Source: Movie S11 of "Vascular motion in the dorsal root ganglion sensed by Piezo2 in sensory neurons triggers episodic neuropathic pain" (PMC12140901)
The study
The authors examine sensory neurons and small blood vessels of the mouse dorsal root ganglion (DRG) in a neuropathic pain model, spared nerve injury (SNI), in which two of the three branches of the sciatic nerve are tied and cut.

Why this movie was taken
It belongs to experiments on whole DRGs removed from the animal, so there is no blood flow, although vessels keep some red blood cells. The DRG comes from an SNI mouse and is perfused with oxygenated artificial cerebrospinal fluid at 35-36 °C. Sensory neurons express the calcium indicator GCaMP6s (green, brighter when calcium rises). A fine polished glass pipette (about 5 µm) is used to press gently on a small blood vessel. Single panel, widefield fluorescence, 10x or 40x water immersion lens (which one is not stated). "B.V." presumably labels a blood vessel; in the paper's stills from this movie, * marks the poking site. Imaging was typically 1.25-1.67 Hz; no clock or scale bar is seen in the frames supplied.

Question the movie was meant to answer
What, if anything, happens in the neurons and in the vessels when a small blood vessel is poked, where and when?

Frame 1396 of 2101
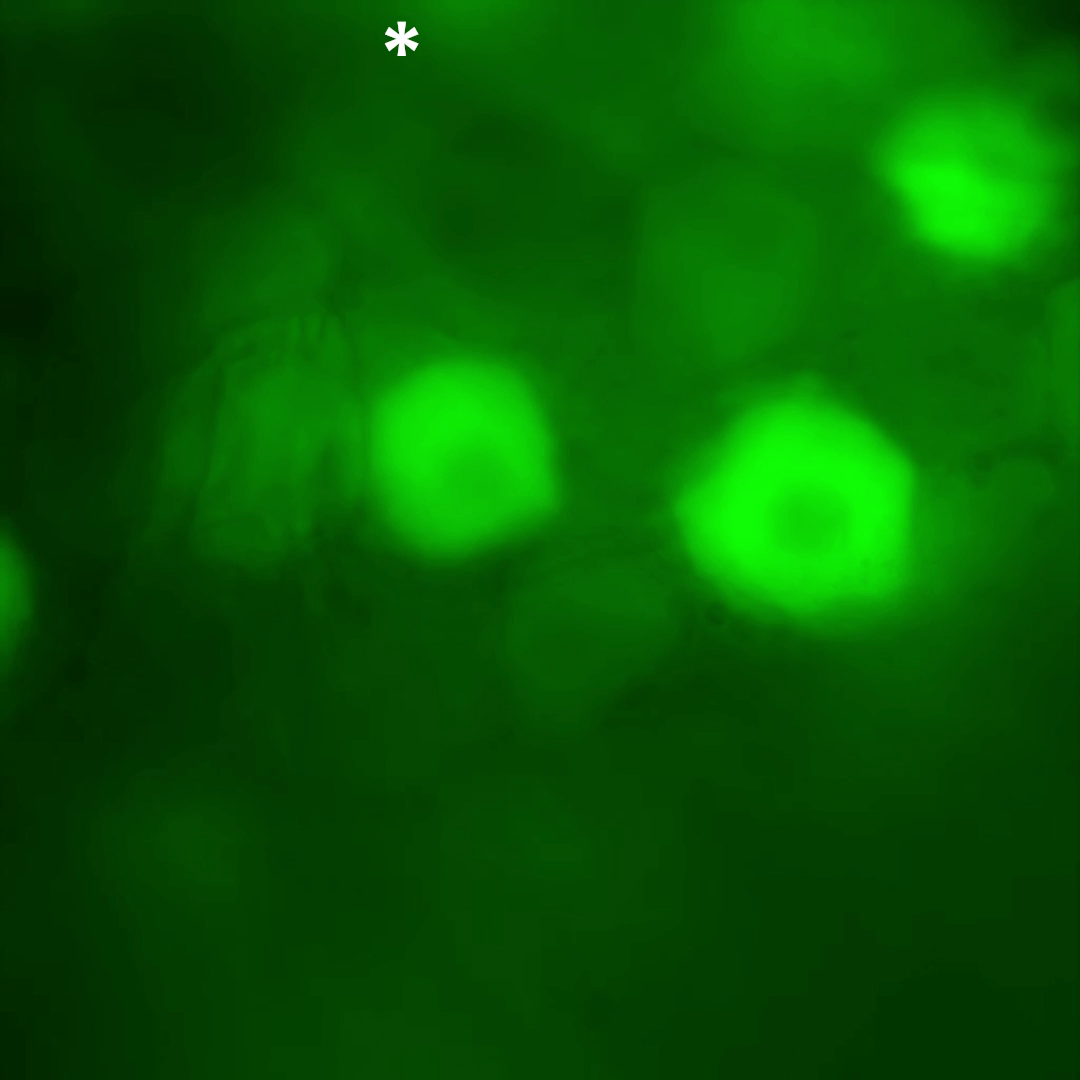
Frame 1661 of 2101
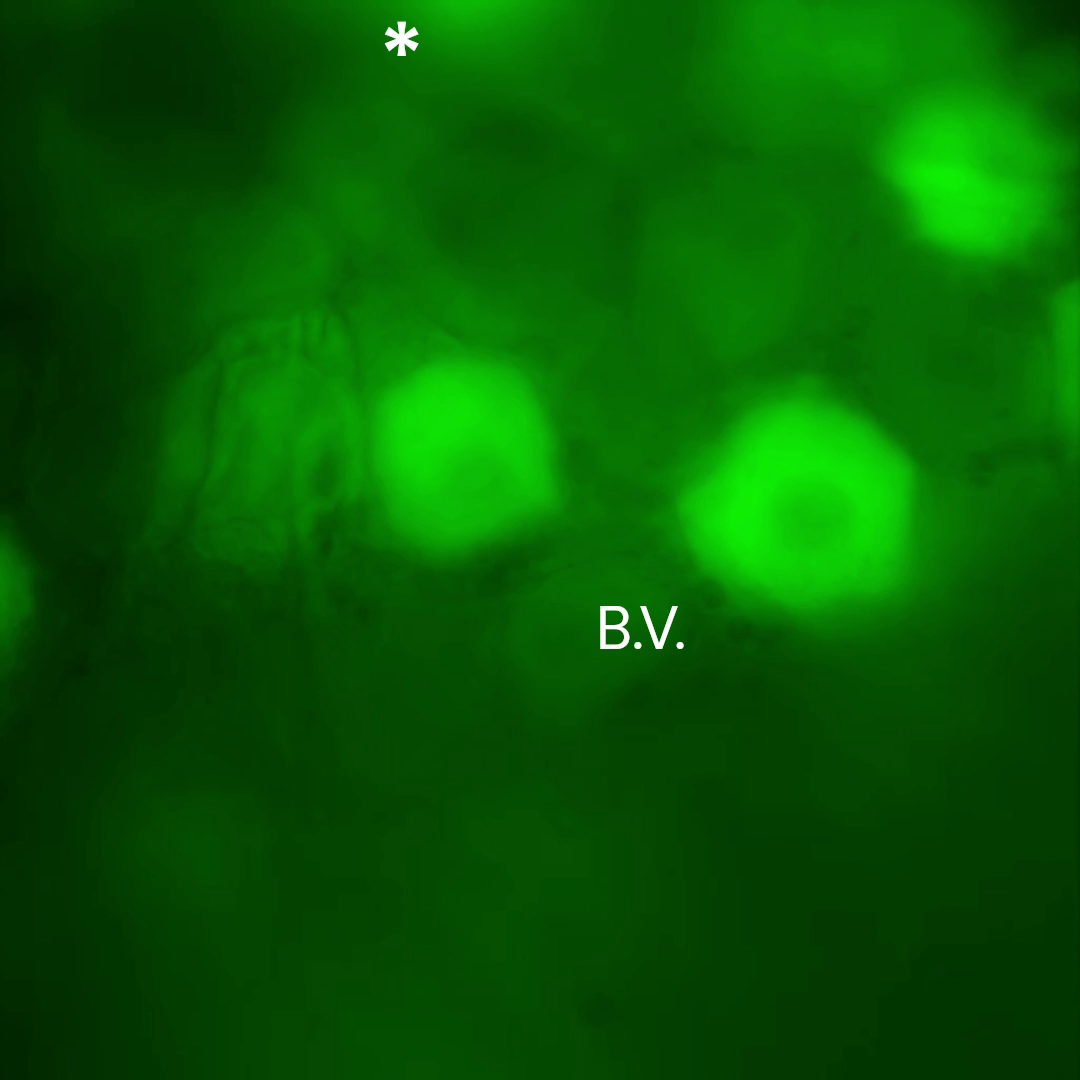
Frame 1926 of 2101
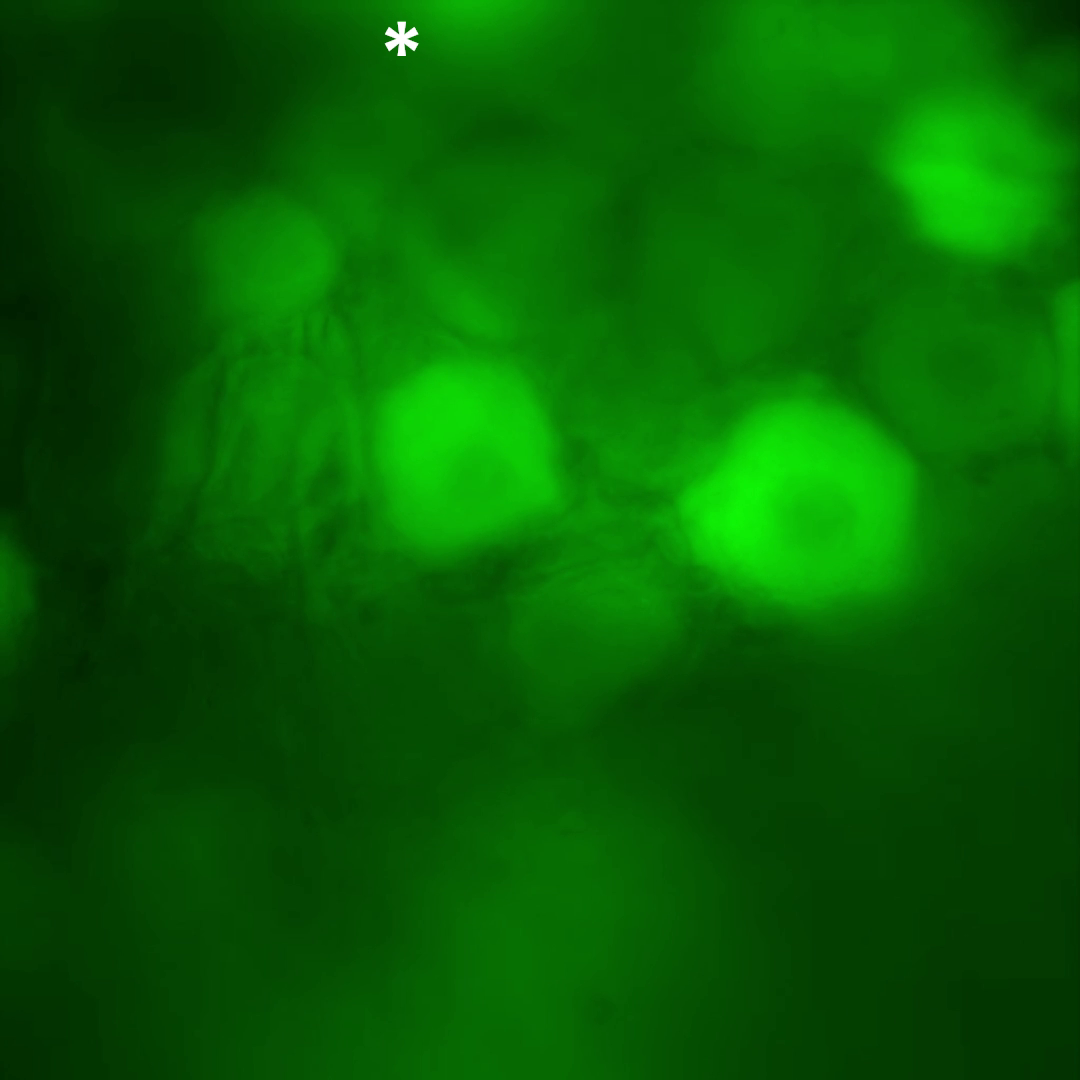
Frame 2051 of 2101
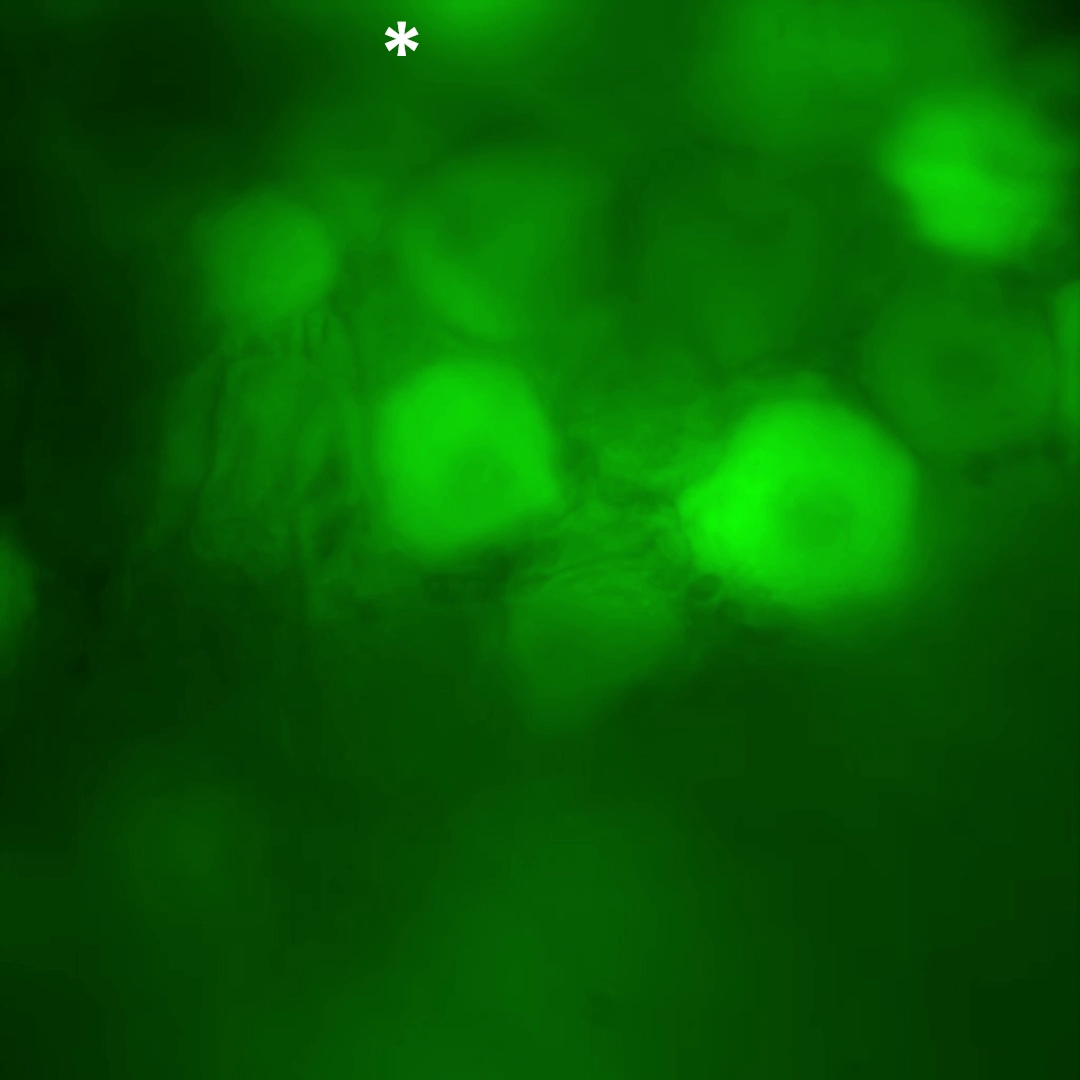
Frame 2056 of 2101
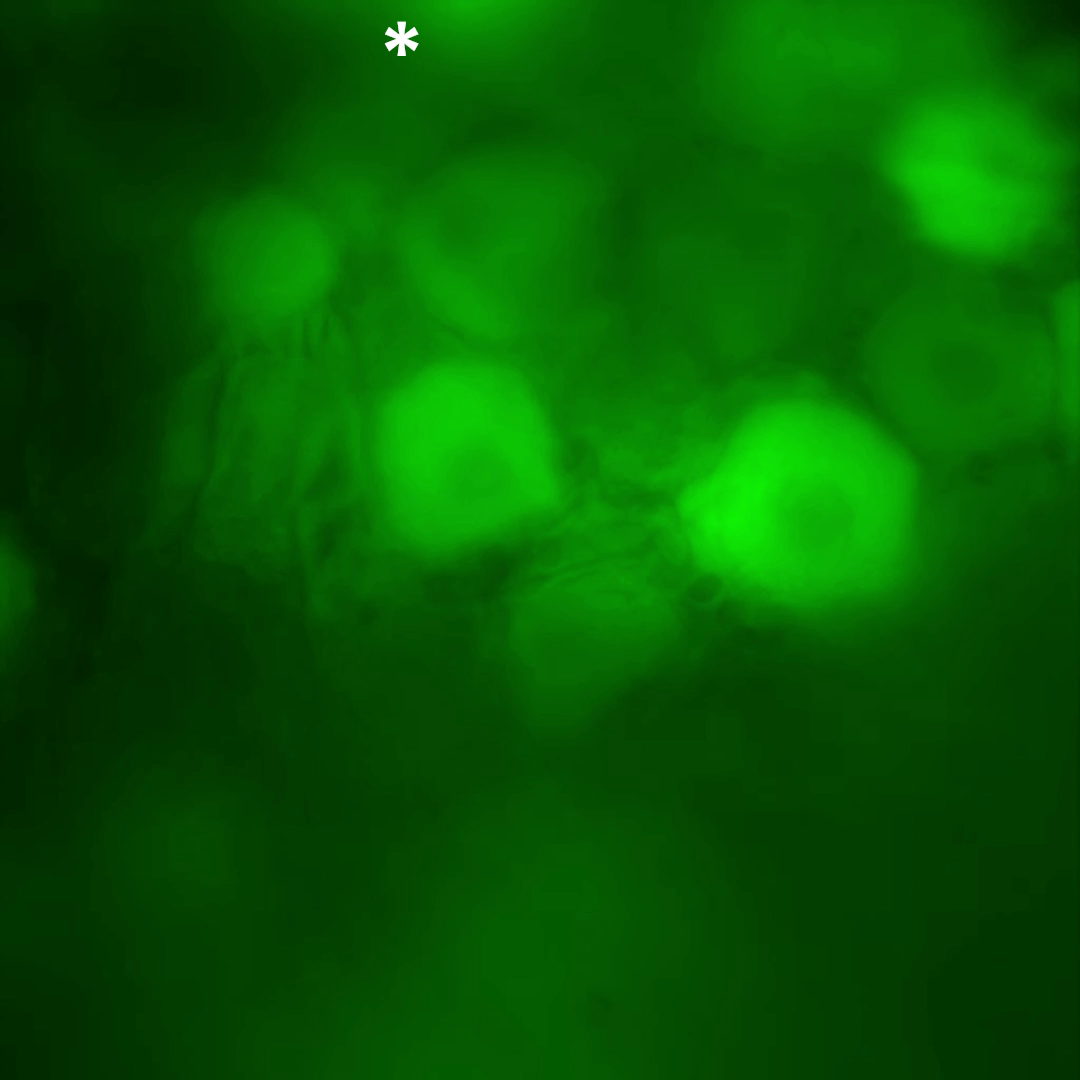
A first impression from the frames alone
Recruitment runs roughly outward from the poke mark, with exceptions. Seen: the neuron toward the asterisk and the soma beside it rise from about 1393-1400. The gap source flashes at 1457, 1525, 1705 and 1757, the dim soma beneath the gap joins at 1757, the ring-like soma gains at 1797-1841 and the farthest deep soma rises from 1821. Inference: this rough near-to-far order over about 70 recorded images could be a slow travelling signal, such as a relay through satellite glia or along a vessel. Two observations break a simple front: the gap source already flashed at 1297, and the large soma on the asterisk side of the paler one, which lies near the mark, brightens late. A signal following a vessel path rather than straight-line distance could explain this, as could chance.

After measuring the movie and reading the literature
Poked ganglion neurons light up in turn
After a blood vessel in an injured sensory ganglion is pressed, neurons brighten one after another over tens of seconds; in this movie the order is not reliably tied to the poke mark, while in one other movie of the same paper activity widens outward from the first cells to fire.

When a small vessel is pressed in an isolated, nerve-injured sensory ganglion, do neighbouring neurons respond together, or does activity spread outward from the poke? The first reader thought it roughly spread, with exceptions. The deciding test goes against that: counting all 8 sources, onset order does not follow distance from the poke mark beyond chance (rho 0.54, p = 0.088).

The staggered brightening is real. With drift of about 2 px or less, somata reach half-rise between frames 1397 and 1841; 1393-1821 holds about 74 images. But focus steps at 1341 and 1389 open this window, and the flashing gap source brightens its surroundings at the same moments, including the dim soma.

The order looked good only for the six sources chosen (p = 0.017). Two somata close to the mark rise late. About a fifth of all points in the field would serve equally well as origin, and distance along the vessels drawn in Fig. 5G gives p = 0.072. The brightest somata rose about a thousand frames earlier, and no displacement marks a fresh poke near 1390.

One other movie does show outward order. In S8, two or three neurons start, then the active area widens over roughly 150 frames. Across 39 cells, onset follows distance from the first three (rho 0.81; 0 of 3000 permutations as high), and neighbours fire closer in time than chance. The distance test held in 10 of 13 settings. It failed in my first pass and at the lowest threshold in both onset definitions, apparently because an early bright spot outside the cluster was taken as a first cell; the repair came after the first failure. This is one event in one mouse, measured from the first cells, since the poke point was not identified. S12 is not significant (6 cells, p = 0.21). In S4, two events, order appears in 6 of 8 analyses and depends on the onset definition. S9 and S10 were not tested for order.

The paper says clusters start 5-20 s after a poke, usually nearby, and Fig. 5D plots staggered transients without positions. I found no test of onset against location there or in the searches. The nearest other paper opened, PMC9330736, only suggests glial waves reaching neurons. The group's earlier paper was unavailable.

Seen: staggering in S11 and outward widening in one S8 event. Untested: generality, origin at the poke, and cause. Travelling constriction, glial relay, or a stimulus weakening with distance all remain; later cells are dimmer, which fits the last. The S11 claim alone deserves a low score; its value is the lead to S8.

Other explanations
1. Chance order of independent neurons in S11. For: p = 0.088-0.18 whenever the near but late cells are kept, 22% of origins do as well. Against: only the reader's selected six (p = 0.017), and the spatial order in S8. About 0.55 for S11.
2. Focus and widefield glow. For: focus steps at 1341 and 1389, simultaneous bumps around the gap source. Against: long, cell-shaped rises in the left, asterisk-side, ring and deep somata. Contributes to some timings (about 0.9); explains all the brightening (about 0.1).
3. Vessel constriction travelling along branches and exciting each neuron mechanically. For: the paper's Piezo2 and vessel evidence. Against: in S11, path distance does no better than chance allows (p = 0.072); no diameter measured. About 0.35 for S8.
4. Relay through satellite glia, ATP or gap junctions. For: neighbours fire close in time in S8. Against: indicator in sensory neurons, so glia are not seen; no blockers tested; the paper reports no clusters from poking cellular areas. About 0.25 for S8.
5. Common stimulus that weakens with distance, with weaker cells later and no travelling signal. For: later cells are dimmer in S8 and S4. Against: nothing decisive. About 0.35 for S8.

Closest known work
PMC12140901 (opened, source): same data; clusters near a poke and staggered onsets plotted; it does not relate onset time to position. 
PMC9330736 (opened, passages; the nearest other paper opened): BzATP activates satellite glia and neurons in mouse DRG; its discussion says glia may take part in calcium waves spreading to neurons, and carbenoxolone cuts the number of neurons activated by nerve stimulation. It differs in using a drug over the whole ganglion and 10 s frames, with no outward order from a focus in the passages read. 
What is left as new: onset-against-distance order among neurons within one cluster (S8, 1 event). 
PMC11024818, PMC5640625, PMC9916822 (not opened, search openings only): glial activity in painful states; astrocyte calcium waves in culture through gap junctions and ATP; dye coupling between DRG neurons and neighbouring glia. 
The group's earlier clustered-firing paper (source reference 3) was sought and not found in the open library; it could already describe this order.

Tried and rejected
Results against a spread: S11 all-8 order p = 0.088, and 0.094 and 0.18 with sources dropped; path distance p = 0.072; S12 six cells rho 0.43, p = 0.21, and rho 1.0 for five cells only after removing the exception, rejected as selective; S8 first pass rho -0.28 with 26 cells, where the set of first cells included a spot at (276,261) outside the cluster; S8 lowest threshold rho 0.19 (p 0.11) and 0.07 (p 0.34). S8 at the highest threshold in a check falls to rho 0.54 and 0.47 (27 cells, still p 0.003 and 0.014). S4: distance order significant in 6 of 8 analyses, with rho -0.48 and -0.08 in the other two (fixed level, low threshold); neighbour similarity significant in 6 of 8. S4 is not a clean repeat.
Also rejected: the pixel correlation in S11 (rho 0.57, 45191 pixels), because pixels are not independent; sharpness of the gap and paler soma while a B.V. label lay there. Poke moment in S11: of eleven steps tested, large apparent shifts occur only among those before frame 225, and none near the asterisk at 1341 or 1389. Not run: order in S9 and S10, vessel diameter, a partial test removing brightness.

